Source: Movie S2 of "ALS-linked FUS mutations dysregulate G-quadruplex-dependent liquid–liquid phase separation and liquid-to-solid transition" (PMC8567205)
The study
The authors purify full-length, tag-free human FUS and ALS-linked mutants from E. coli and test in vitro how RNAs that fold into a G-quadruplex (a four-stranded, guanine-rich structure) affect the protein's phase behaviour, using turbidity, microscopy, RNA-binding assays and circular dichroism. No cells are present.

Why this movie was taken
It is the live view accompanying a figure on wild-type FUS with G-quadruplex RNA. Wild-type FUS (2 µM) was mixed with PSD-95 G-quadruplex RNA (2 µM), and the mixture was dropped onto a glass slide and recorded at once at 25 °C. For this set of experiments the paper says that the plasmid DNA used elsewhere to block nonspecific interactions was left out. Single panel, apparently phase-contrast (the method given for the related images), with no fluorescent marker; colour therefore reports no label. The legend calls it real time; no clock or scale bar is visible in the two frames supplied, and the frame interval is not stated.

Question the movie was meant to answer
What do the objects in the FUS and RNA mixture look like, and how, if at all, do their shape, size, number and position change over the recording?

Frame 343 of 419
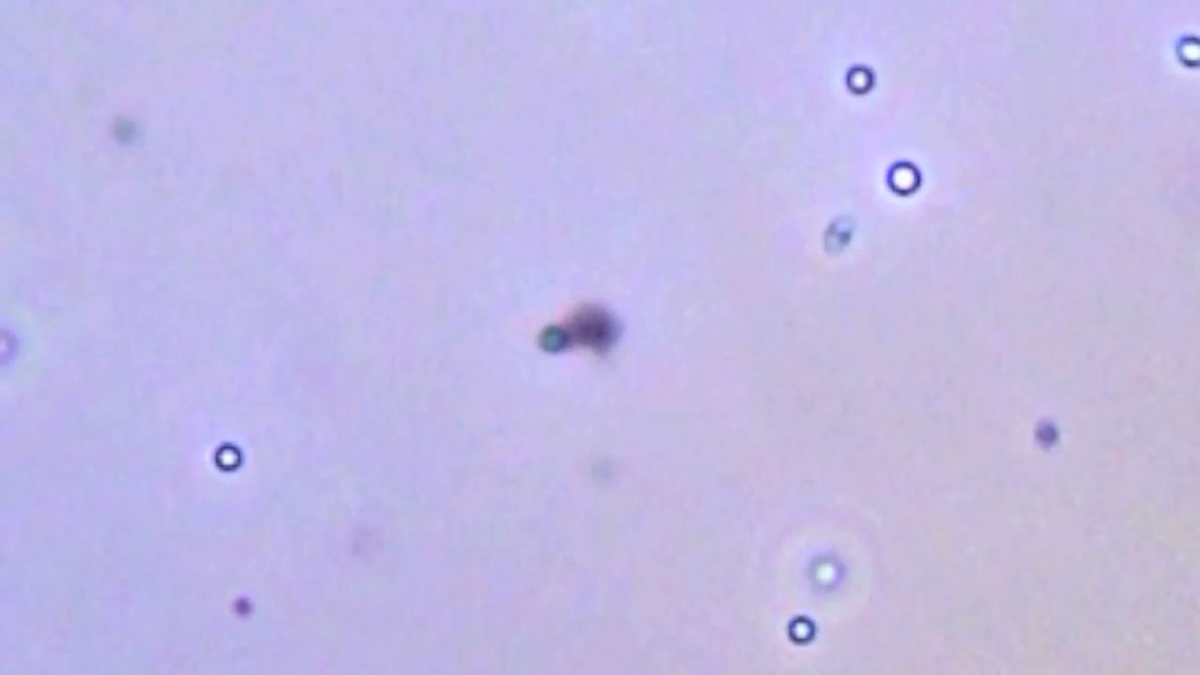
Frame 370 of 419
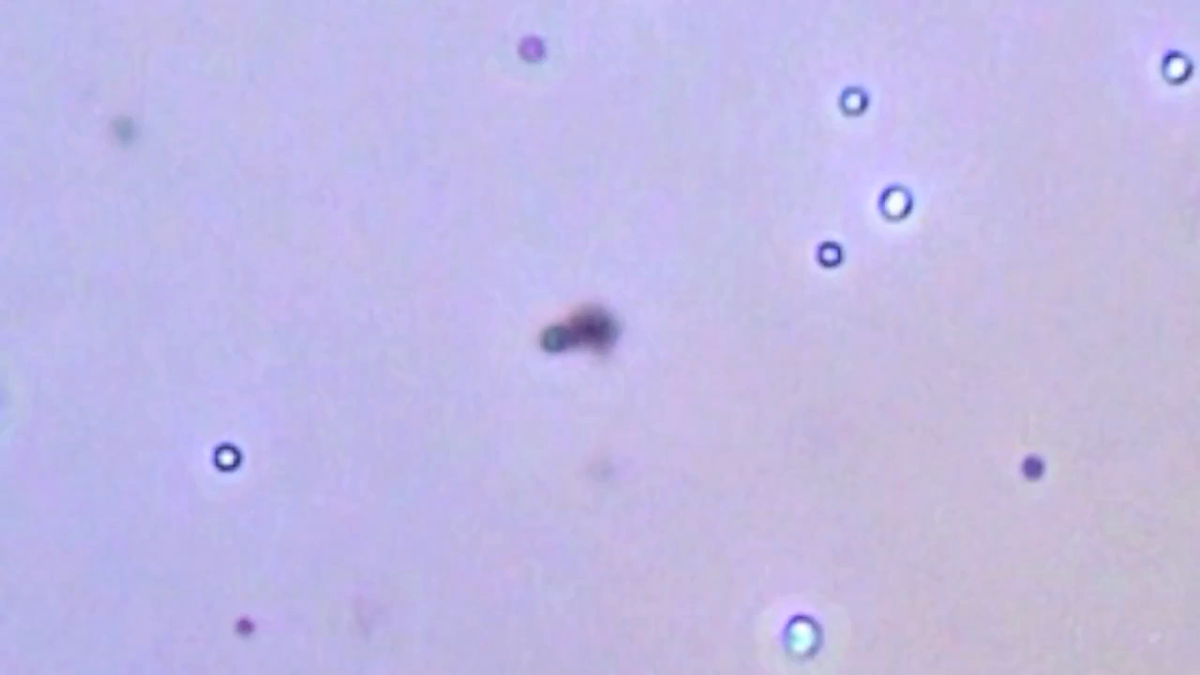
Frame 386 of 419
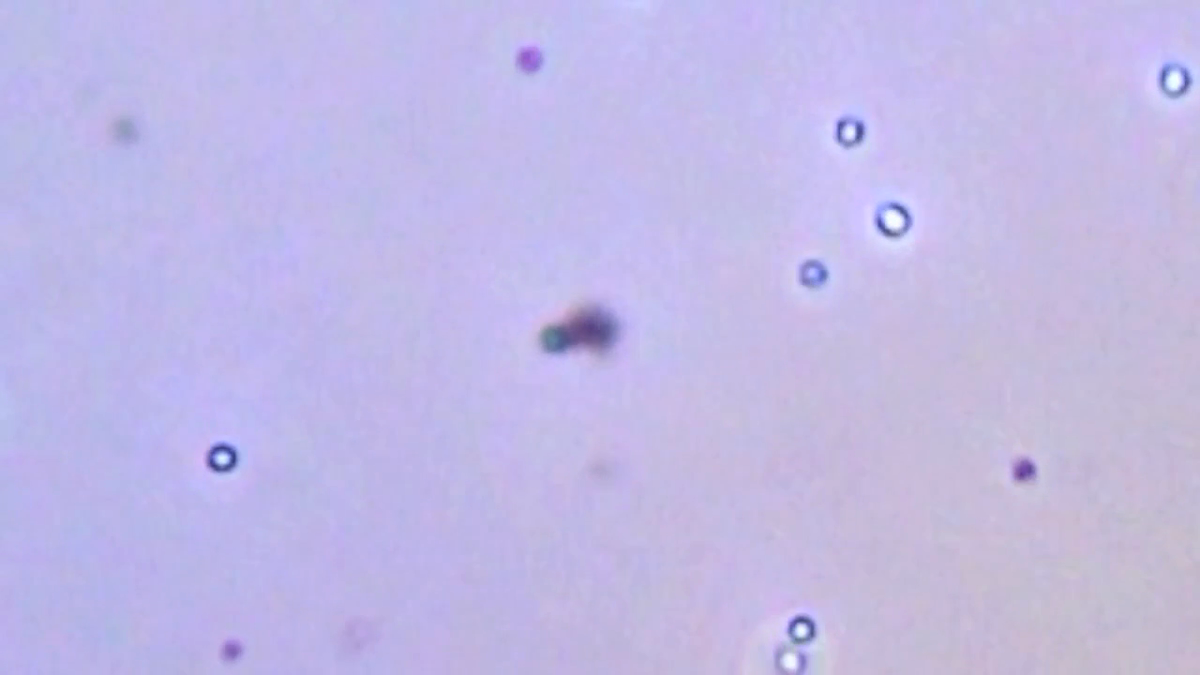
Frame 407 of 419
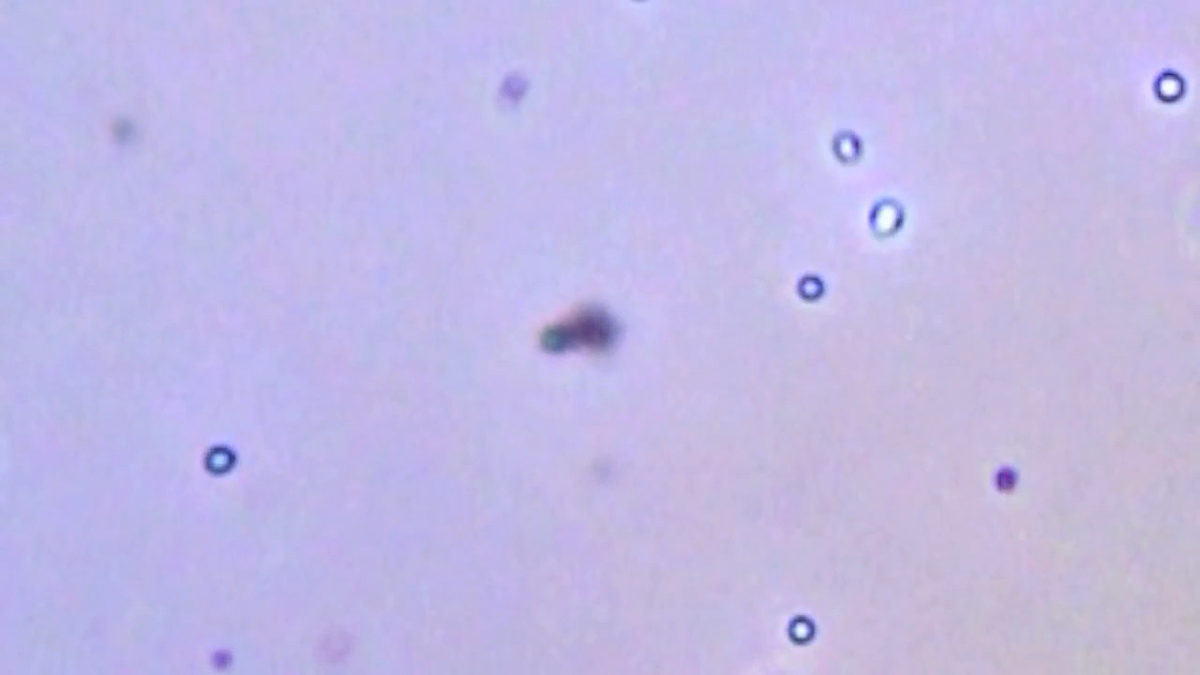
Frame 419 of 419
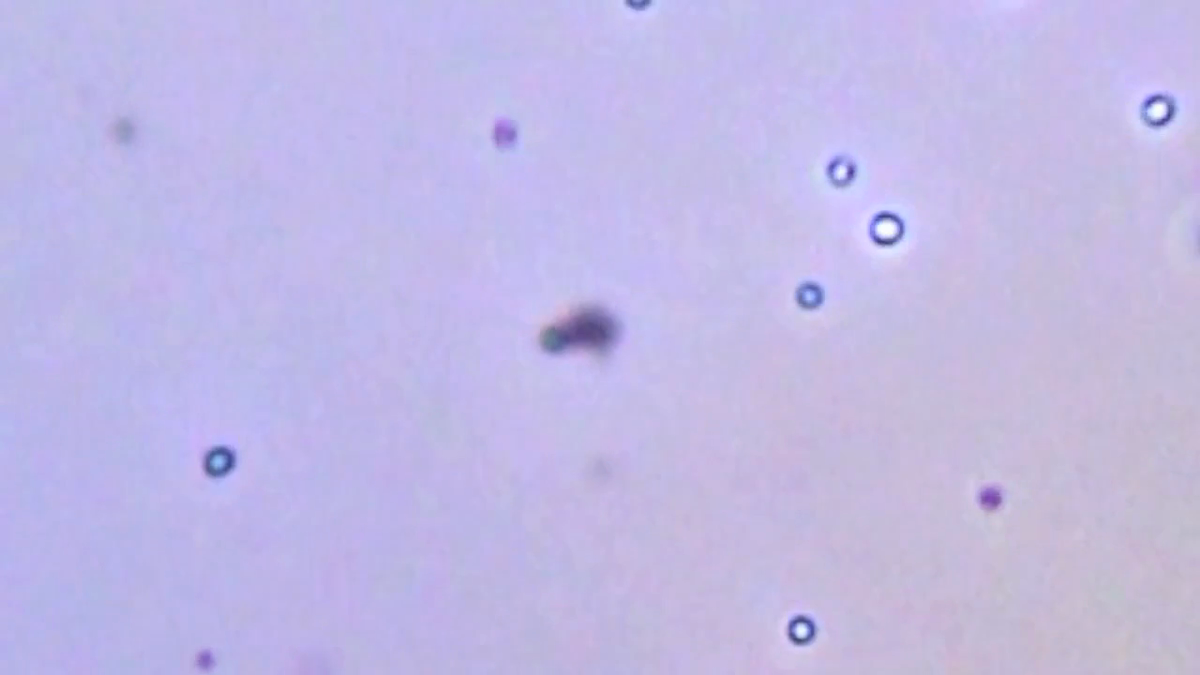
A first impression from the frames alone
A droplet resting alone on glass for more than 250 frames abruptly slips, darkens and turns oval. Seen: this ring hardly moves from about 96 to 359. It then slips by a small fraction of its width in the general drift direction, its bright centre falls to buffer level and below, and its outline becomes oval and larger by 419. No visible body touches it; the nearest drifting small body passed several ring widths away around 258-275. Slip and dimming begin together, so one physical event may cause both. Inference: a pinned contact line may have given way, so the droplet spread and lost its lens profile, or internal hardening may have changed its adhesion. The first explanation accounts for the slip more directly.

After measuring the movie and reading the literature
A stuck FUS droplet slips, then darkens
One protein–RNA droplet stuck to glass for hundreds of frames slid by about a third of its width while it dimmed, widened and turned slightly oval with nothing visible touching it; it looks like an early, incomplete example of the droplet-to-aggregate change the paper reports, and a slide ahead of the dimming was measured in 3 of 6 such droplets.

In Movie S2 a small FUS/G-quadruplex RNA droplet sits on the glass left of the central aggregate for about 270 frames. The first reader saw it slip, darken and turn oval. The pixels bear this out for that one droplet: x is 228 until frame 366, then 227.1 at 370, 225.0 at 378 and 218.7 at 418, while the centre falls from +34 to -14 grey levels, the footprint grows by a fifth and the aspect ratio goes from 1.01 to 1.07. A second stuck droplet keeps its place, size and brightness, which excludes drift and refocusing. Nothing visible adjoins the moving droplet.

What caused it is untested. No movie images the contact with the glass, changes focus, or omits the RNA, so the mechanism stays inference.

Six stuck droplets darken across the three movies. Movement comes before dimming in 3 of 6: this one, S1, and S3's large droplet. That order is weak: here the lead is one image and 0.9 px, and in S1 and S3 large the centres are near saturation, which could hide early dimming. In S3's first droplet movement and dimming coincide; the droplet at S2's aggregate dims with almost no movement. S3's lone droplet, the only other one without a visible neighbour, dims before it grows and does not jump. In this S2 droplet, too, dimming starts at 378 and growth at 385. So the idea that spreading flattens the droplet and thereby dims it finds no support in either of the two droplets without a neighbour, although a contact line giving way may still explain the slip itself.

The likeliest account is the conversion the authors report: rapid droplet-to-solid transition without blocking DNA, cited to Movie S1 and shown for contact cases in Fig. 6C. The S2 legend discusses only the collision. This droplet would be an early, incomplete example; it has not turned fully dark when the movie ends. Static bulk images show hexanediol-resistant aggregates (Fig. S9), but the solidity of this object was not tested. Partial lifting out of focus is not fully excluded, though the slip slows while neighbouring bodies drift on.

Condensates wetting glass are known (another protein). What is left as new is a small displacement at the onset of darkening, seen beforehand in 3 of 6 droplets. It is a reason to repeat the assay on coated glass with a focus series, not evidence that the glass drives solidification. Several supplementary figures, including S11, were not viewed. Score low to modest.

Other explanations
1. Contact line gives way and the droplet spreads, with no material change (the first reader's favourite; about 12%). For: slip leads by one image in S2 left. Against: in both droplets without a visible neighbour (2 of 2), dimming precedes footprint growth; 2 of 6 have no discrete slip; S1 ends granular and dark.
2. Hardening inside the droplet alone, adhesion changing as a consequence (about 12%). For: dimming before spreading in S2 left and S3 lone. Against: the first S2 displacement precedes dimming, though by a single image and 0.9 px.
3. Partial detachment or tilting out of focus (about 8%). For: height changes a ring's look in this movie. Against: it decelerates, and nearby drifting dark bodies move about 40 px left over 370-418 versus 8-9 px here. Not tested by refocusing.
4. Unseen contact with a small or out-of-focus body (about 2% for S2 left; real for S1, which adjoins a faint dark patch).
5. Stage drift, global refocus, compression (under 1%): excluded by the bottom ring.

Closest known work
Nearest: PMC8567205 (source, opened): same conversion, stated as liquid-to-solid transition and attributed to Movie S1; slip not mentioned in what was read. 
PMC11480758 (opened at passages): ELF3 prion-domain condensates gradually wet and spread over glass; different protein and method, no abrupt slip or darkening in the passages read. 
PMC13309791 (opened at passages): discusses the source's PSD-95 and CaMKIIα G4 RNAs with FUS, noting the concentrations used lie where turbidity is enhanced; no single-droplet slip in the passages read. 
PMC11288893 (opened at passages): FUS droplets harden from the surface over days to months, and RNA prevents it; different speed and opposite RNA effect. 
PMC11024109, PMC8924231: search openings only, not opened.
Left as new: only a small displacement around the onset of darkening, before it in 3 of 6 droplets and in 1 of 2 without a visible neighbour.

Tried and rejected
Stage drift and refocus (bottom ring constant). Repeated frames as the cause of abruptness: the change spans at least seven distinct images. Flow as a general driver: S2's slip is roughly down-flow, but S3's lone droplet expands sideways and S3's first moves away from its neighbour. My earlier wording, that slip often precedes darkening and that spreading precedes solidification, is withdrawn: counts are 3 of 6 and, for spreading, 0 of 2 droplets without a visible neighbour. Failed and unused: a check and the end of a check (script errors), registration of faint grey spots in S2, fixed-centre spokes for S2 from 394, S3 large with wrong coordinates (redone), middle row of a check (wrong crop). S1's fixed object registers within 0.35 px over 98-178 but jitters by up to 1.1 px at other frames. Absolute time not derived. Searches on glass wetting mostly returned water-droplet physics.

